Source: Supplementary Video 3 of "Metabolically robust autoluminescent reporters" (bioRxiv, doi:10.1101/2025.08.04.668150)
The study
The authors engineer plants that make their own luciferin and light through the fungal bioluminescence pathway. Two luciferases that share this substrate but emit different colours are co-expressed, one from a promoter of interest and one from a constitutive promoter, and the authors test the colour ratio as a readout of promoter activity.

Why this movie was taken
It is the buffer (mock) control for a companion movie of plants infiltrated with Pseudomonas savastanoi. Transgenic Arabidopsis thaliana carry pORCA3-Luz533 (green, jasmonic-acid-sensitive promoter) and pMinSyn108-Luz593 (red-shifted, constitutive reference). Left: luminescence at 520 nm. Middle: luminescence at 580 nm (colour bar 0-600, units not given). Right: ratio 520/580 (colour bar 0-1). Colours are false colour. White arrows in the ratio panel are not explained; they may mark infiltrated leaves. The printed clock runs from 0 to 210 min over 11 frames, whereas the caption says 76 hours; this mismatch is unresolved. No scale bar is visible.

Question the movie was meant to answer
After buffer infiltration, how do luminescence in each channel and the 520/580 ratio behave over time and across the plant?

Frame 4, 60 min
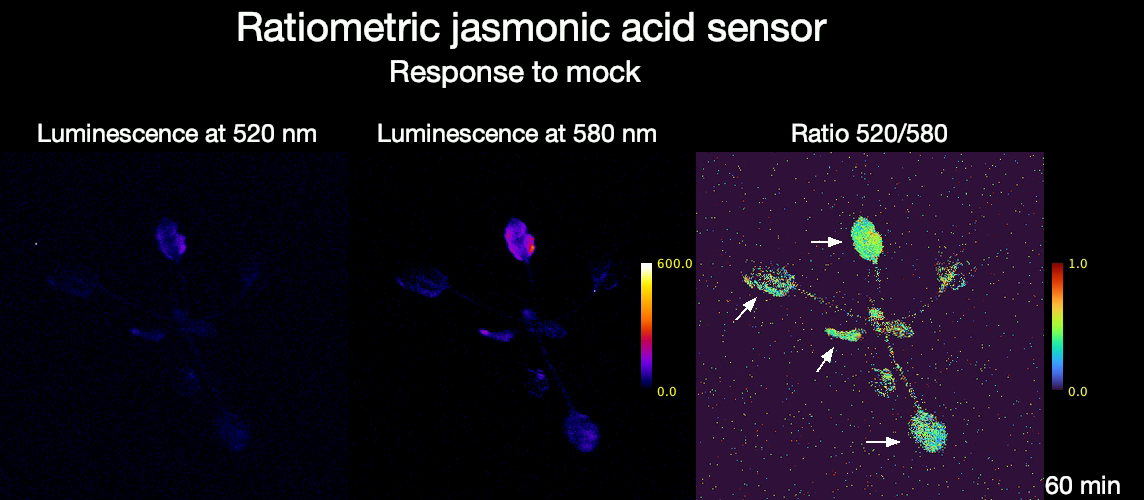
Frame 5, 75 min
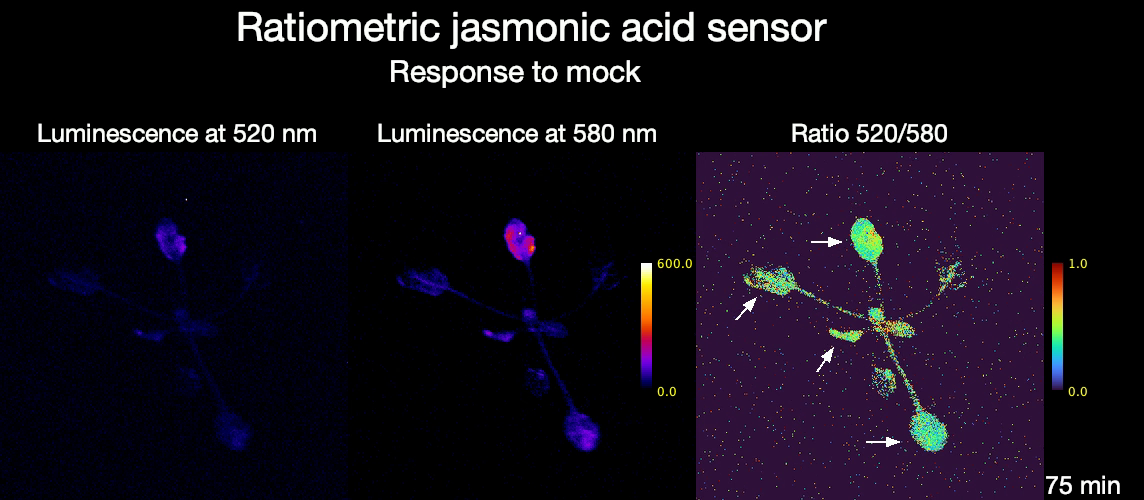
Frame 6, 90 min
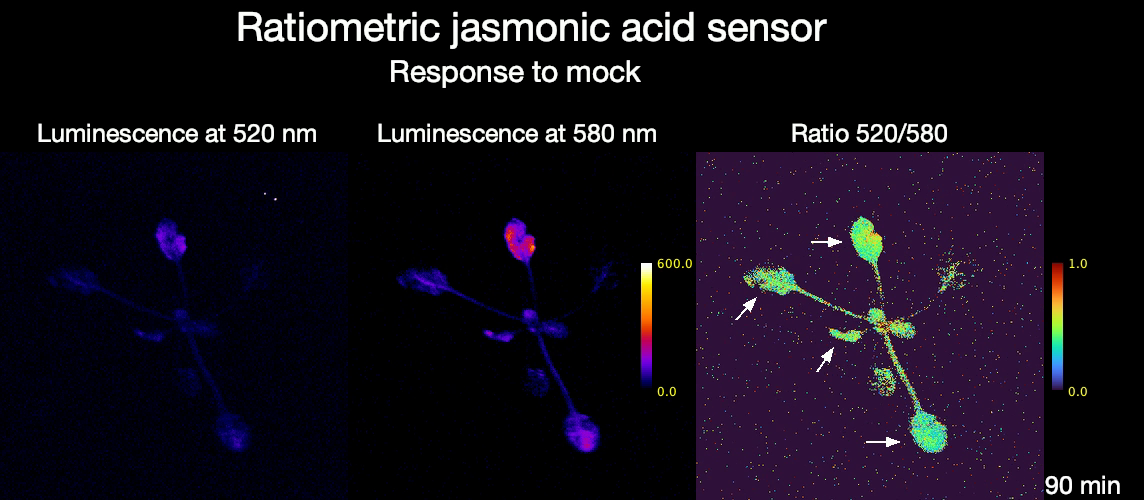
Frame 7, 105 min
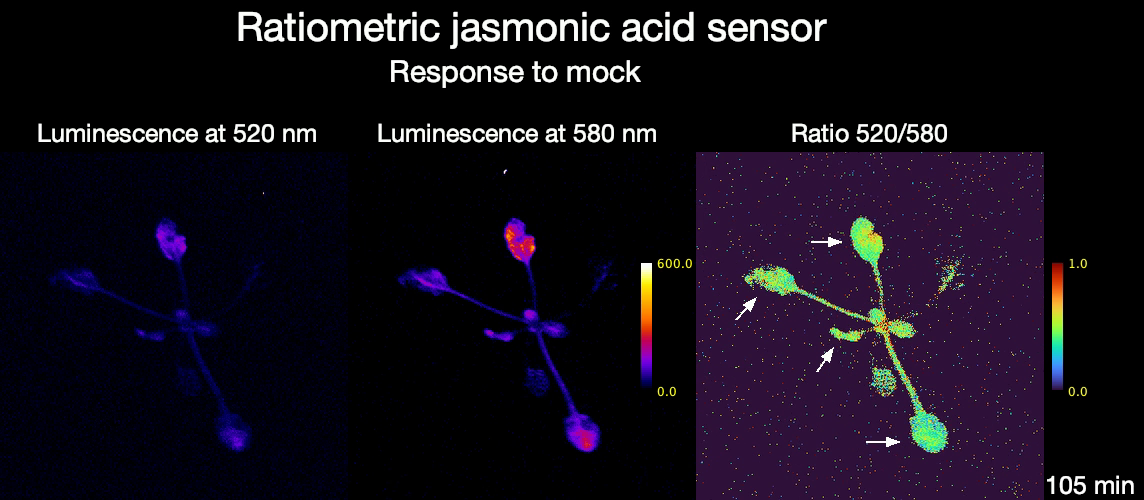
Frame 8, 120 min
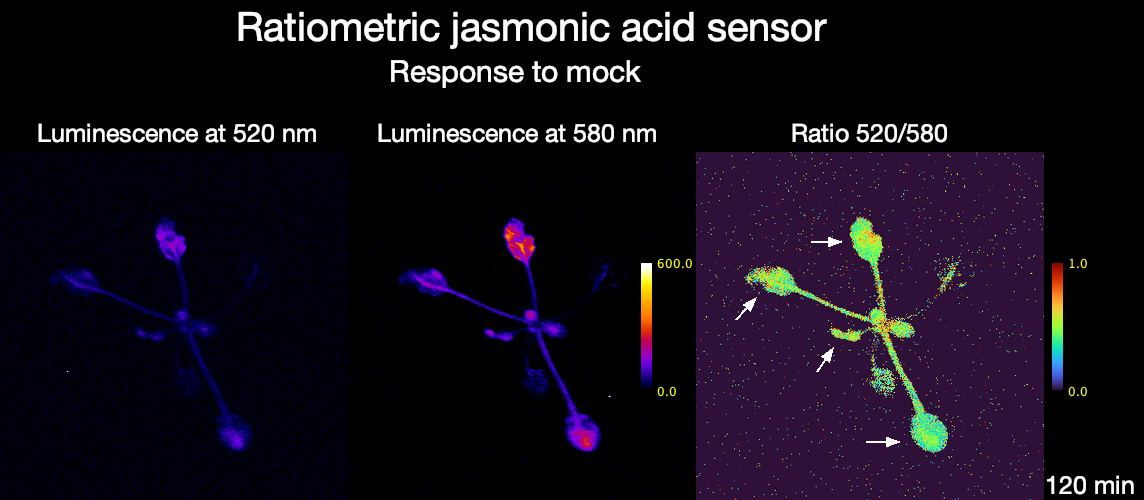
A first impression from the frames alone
A high-ratio patch spreads through a mock-treated leaf away from its brightest margin. Seen: a patch beside the notch rises in 520/580 ratio from about 0.50 (60 min) to 0.68 (210 min) and widens steadily, while the margin hotspot keeps an ordinary ratio. Between 105 and 150 min the blade's total Luz593 light is level, so more shared luciferin cannot by itself explain the change. Known: mechanical damage can raise jasmonate, and pORCA3 should follow it. Inference: handling or buckling started a local jasmonate response that spreads to neighbouring cells. Changed light absorption in folded, waterlogged or damaged tissue could mimic it, because chlorophyll and tissue depth affect the two colours differently. The value overlaps the weaker infected leaves of the companion movie, so it matters for what counts as a response.

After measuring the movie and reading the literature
Buffer-injected leaf develops a jasmonate-reporter patch
In one of four leaves marked by arrows on a buffer-treated plant, a patch slowly shifts toward the colour that signals jasmonate activity; a wound response to the injection is the likeliest cause but is untested, and the authors' own figure shows this patch without commenting on it.

What would decide the cause is missing: no infiltrated constitutive/constitutive Arabidopsis under these filters, no coi1 plant, no transcript, no photograph of folds or syringe marks. What follows is a pattern in one leaf and an inference about it.

The plants carry a green luciferase on a jasmonate-responsive promoter and a redder one expressed constitutively. Both use one luciferin, so the ratio should follow the promoter. The movie is the buffer control.

The patch in the upper arrowed leaf is real. Its ratio climbs from 0.51 at 60 min to 0.68 at 210 min, the opposite flank from 0.43 to 0.50, and the margin hotspot stays ordinary. Re-dividing the intensity panels agrees. Background is negligible and colour misregistration only paints false leaf rims.

Steady spread is not established. The whole leaf rises, which enlarges any fixed-threshold area. Relative to the leaf median, the ratio panel shows growth while re-divided panels show almost none until 150 min; only the last step appears in both. At 210 min the brightest red-channel tissue lies inside the patch.

Across leaves, counted on valid pixels only, the growing patch occurs in 1 of 4 arrowed buffer leaves (contrast 0.12 to 0.25); the other three stay flat. Four of 4 infected leaves form patches, and 0 of 3 non-arrowed leaves in the companion movie do. Three of 4 buffer leaves rise in median by 0.05-0.08; the fourth changes by 0.02, within the 0.03-0.04 frame-to-frame wobble. Against a purely local response, the buffer plant's centre (0.49 to 0.56) and two petioles rise as well, though they are dim. That may be export from treated leaves or low-light bias; I cannot tell.

A local wound response to infiltration or handling is my best reading, about 0.55. The same group reports that pORCA3 plants respond to wounding in 2-3 h and to infiltration with this pathogen "primarily to wounding itself". The chief rival is optical: the patch abuts a notch, and some constitutive two-colour tobacco leaves drift upward by about a sixth after infiltration. The round dim spot beside the patch may be a syringe mark; this is unproven.

The paper displays the finding without discussing it. Supplementary Figure 14A enlarges this leaf, patch included, and plots the buffer ratio rising from about 0.42 to 0.50, while the text calls the ratio stable. The useful remainder is a caution from one leaf: its peak (0.71) approaches the two weaker infected leaves (0.74, 0.77).

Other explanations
(1) Optical change (water-soaking, drying or a fold altering green absorption), about 0.3. FOR: the patch abuts a notch; solidity dips as the ratio rises; constitutive/constitutive N. benthamiana drifts from about 3.0 to 3.5 after infiltration in two dose groups, slightly up in the buffer group, flat in one (read by eye, Supp Fig 11). AGAINST: the patch rises about 35%, and keeps rising 150-210 min while the notch relaxes slightly. Not excluded.
(2) Fold-specific handling damage rather than infiltration, about 0.1: position fits and only the notched leaf has the growing patch, which supports it; the notch predates most of the rise.
(3) Substrate, brightness or offset artefact, about 0.05 for the patch: offset negligible, ratio-brightness correlation -0.18 to 0.03 at 75-120 min, but +0.47 at 210 min goes the other way. It remains a live explanation for the dim petioles and centre, where thresholding biases the ratio.
(4) Colour misregistration (about 0.45 px): makes false leaf rims; interior patch survives. Excluded for the patch.
(5) True cell-to-cell spread: not shown, since thresholded area depends on how the ratio is obtained.

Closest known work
PMC13376918 (opened; Nat Commun 2026, the same group; the source cites a 2025 preprint on the same subject as ref. 3, which could not be opened). It reports that wounding pORCA3-nnLuz N. benthamiana induces local luminescence in 2-3 h; that JA reporters infiltrated with P. savastanoi 'responded within 2.5 h, primarily to wounding itself'; and that constitutive-luciferase lines also brighten at infiltration sites. Same: promoter, infiltration, timing, wound explanation. Differs: intensity only, so metabolism and promoter are confounded. What is left as new: one Arabidopsis leaf in which a two-colour ratio, not just brightness, rises locally after buffer. Its supplements were not read. Seen only as search abstracts: PMC11173247, PMC13096701 (wound jasmonate burst in Arabidopsis), PMC6941820 (optical window in plants).

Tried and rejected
Background offset (negligible). Colour misregistration (found, rims only). One-frame bright speck at 75 min in 580 (masked). Steady spread (depends on ratio source). First version of my own claim that only infiltrated leaves rise: rejected, because mock petioles and centre rise too. First version of my claim that two further buffer leaves show growing contrast: rejected once fill pixels were removed. First decode of Video 4 used a truncated colour bar and was discarded; after correction its 520 panel still does not scale 1:1 with the ratio panel (slope about 0.5), so only the ratio panel was used, and it saturates in the top infected leaf. Frames at 0-20 min were too dim to use.

